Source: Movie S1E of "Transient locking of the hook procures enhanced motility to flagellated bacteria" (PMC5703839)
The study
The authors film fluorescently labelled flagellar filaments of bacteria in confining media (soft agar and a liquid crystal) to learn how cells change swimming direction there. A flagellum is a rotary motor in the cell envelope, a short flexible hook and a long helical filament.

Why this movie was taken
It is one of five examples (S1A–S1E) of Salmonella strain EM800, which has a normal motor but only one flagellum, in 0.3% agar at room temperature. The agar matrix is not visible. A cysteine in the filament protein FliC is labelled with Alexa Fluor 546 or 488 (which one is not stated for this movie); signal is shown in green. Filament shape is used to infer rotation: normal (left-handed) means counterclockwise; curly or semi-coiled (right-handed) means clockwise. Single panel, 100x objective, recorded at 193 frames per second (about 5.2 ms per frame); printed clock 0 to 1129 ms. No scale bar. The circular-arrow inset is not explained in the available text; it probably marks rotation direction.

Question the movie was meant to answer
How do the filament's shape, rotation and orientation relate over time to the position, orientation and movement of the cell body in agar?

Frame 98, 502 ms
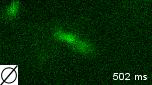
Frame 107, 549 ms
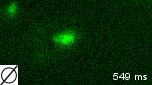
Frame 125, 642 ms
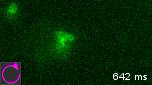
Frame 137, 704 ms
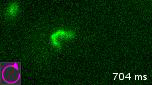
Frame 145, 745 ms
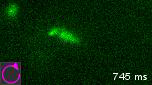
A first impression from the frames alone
The filament appears to change ends on a body that hardly turns. In the frames, the projecting signal leaves the original end, gathers into a compact patch (about 538 to 549 ms), spreads along the flank (about 565 to 650 ms), forms a hook (704 ms) and ends at the opposite end (740 to 745 ms). A body-sized bar stays near the same place throughout. The inference is that the cell exchanges front for back by moving its propeller over the surface, so a body with no room to turn could still reverse. From other work, stuck E. coli can reverse without turning the body (cited in the earlier notes); here the intermediate path along the flank can be followed. Body and filament overlap, so a body turning end over end is not excluded.

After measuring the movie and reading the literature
Bacterium's propeller flips to its other end
In one trapped bacterium the single flagellum leaves one end of the cell, folds over it and comes out at the other end, as the source paper already describes, but the cell body also swings and shifts, so it did not stay still.

What cannot be settled comes first: no pole is marked and depth is not recorded, so this movie cannot exclude a body that turns end over end. With that limit, the filament appears to change ends in the one event filmed (1 of 1).

Early on, a wide dim body lies upper left and a thin bright filament trails lower right, with widths of 8.5-9.5 and 5.5-6.5 pixels. From frame 98 the trailing part gathers over the body and the object's length falls from about 42 to 22-25 pixels. A lower lobe and then a hook follow, and by frame 145 a thin filament projects from the left with the wide part on the right. Signal is kept and the neighbour barely moves, so bleaching and drift do not explain it.

The claim that the body hardly turns and stays in place is not confirmed. A rod fit goes from 42-54° to 12°, slightly past horizontal, then back to about 30°, while its centre moves about 13 pixels. A second fit shows the same early swing with different intermediate values. Much of the motion precedes the first reader's window. In frames 116-142 the fit cannot say which lobe is the body, and in frames 128-140 it prefers the sweeping one, which is evidence against my reading.

I still favour a filament swept over the cell, because by frame 136 the sweeping arm is narrow and bright and the other body-like. The difference is modest. In S1A a dim body stays put while the filament runs along it to the far end. All four agar siblings show the filament relocating, but none keeps its body still throughout: S1A later turns, S1B and S1D turn by eye, and S1C keeps its axis within about 18° while moving about 30 pixels. Body sliding may therefore contribute.

The source paper reports this. It describes filaments flipped from one side of the cell to the other, cites S1A-S1E, notes that some bodies keep their orientation, and says free bodies counter-rotate. Figures 2, 3 and 5 show or draw it; Fig. S4 pools filament shapes only. PMC7326100 describes a related reversal in swarming E. coli. Motor drive and hook locking are the authors' inferences, untested here.

The early body swing before the annotated stop is all that is left; it is absent in S1C, the one sibling that could be measured. Low interest.

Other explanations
1. Body turns end over end with its filament (about 13%). FOR: best rod fit can be joined into a continuous turn 0, 66, 90, 114, 156, 210°. AGAINST: the sweeping arm is the narrow bright one by frame 136 (6.5 px, peak 160, versus 8 px, peak 93; one width difference of 1.5 px, so modest evidence); S1A shows filament moving relative to a visible body. Out-of-plane turning not excluded.
2. Body slides past a filament held in agar (about 10% as main cause). FOR: 13 px shift in S1E, about 30 px in S1C. AGAINST: in S1E the filament shortens, folds and sweeps.
3. Artefact, drift, bleaching or splice (about 2%). AGAINST: steady neighbour, kept signal.
4. Mechanism rival: flagellar rolling or thrust rather than a locked hook. Not testable here; the authors annotate a stopped filament, which disfavours thrust.

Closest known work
PMC5703839 (source; opened): same strain, medium and event; this movie is one of its five examples. Left as new: only a body-angle trace for one cell.
PMC7326100 (opened): cheY-deletion E. coli swarmers reverse as flagella roll to the other end, with little body rotation when there is no room. Same outcome and idea; differs in many filaments, CCW only, no shape change. It cites Turner 2010 (not opened) for wild-type reversals.
PMC5711944 (opened, passages): Pseudomonas putida bundle wraps the body; differs in a polar tuft and sustained wrapped swimming; cites Kühn 2017 (not opened).
PMC12820085 (search opening only): wrapping in narrow passages; other species.

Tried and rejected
Whole-object moments mix body and filament; used only for extent and intensity. Fixed-rod filter ambiguous in frames 116-142. Half-frame arm angle invalid before frame 136. Minimum projection of 110-128 is a Y, not one persistent rod, which goes against a fixed body bar being demonstrable. Clipped-brightness rod fit on siblings worked only in S1C; overlays show it on the filament in S1A, S1B and S1D, so the first draft's statement that S1C supports a still body was narrowed. Drift, loss of signal and black frames checked. Searches 23, 24, 29, 31, 32, 33 gave nothing closer.

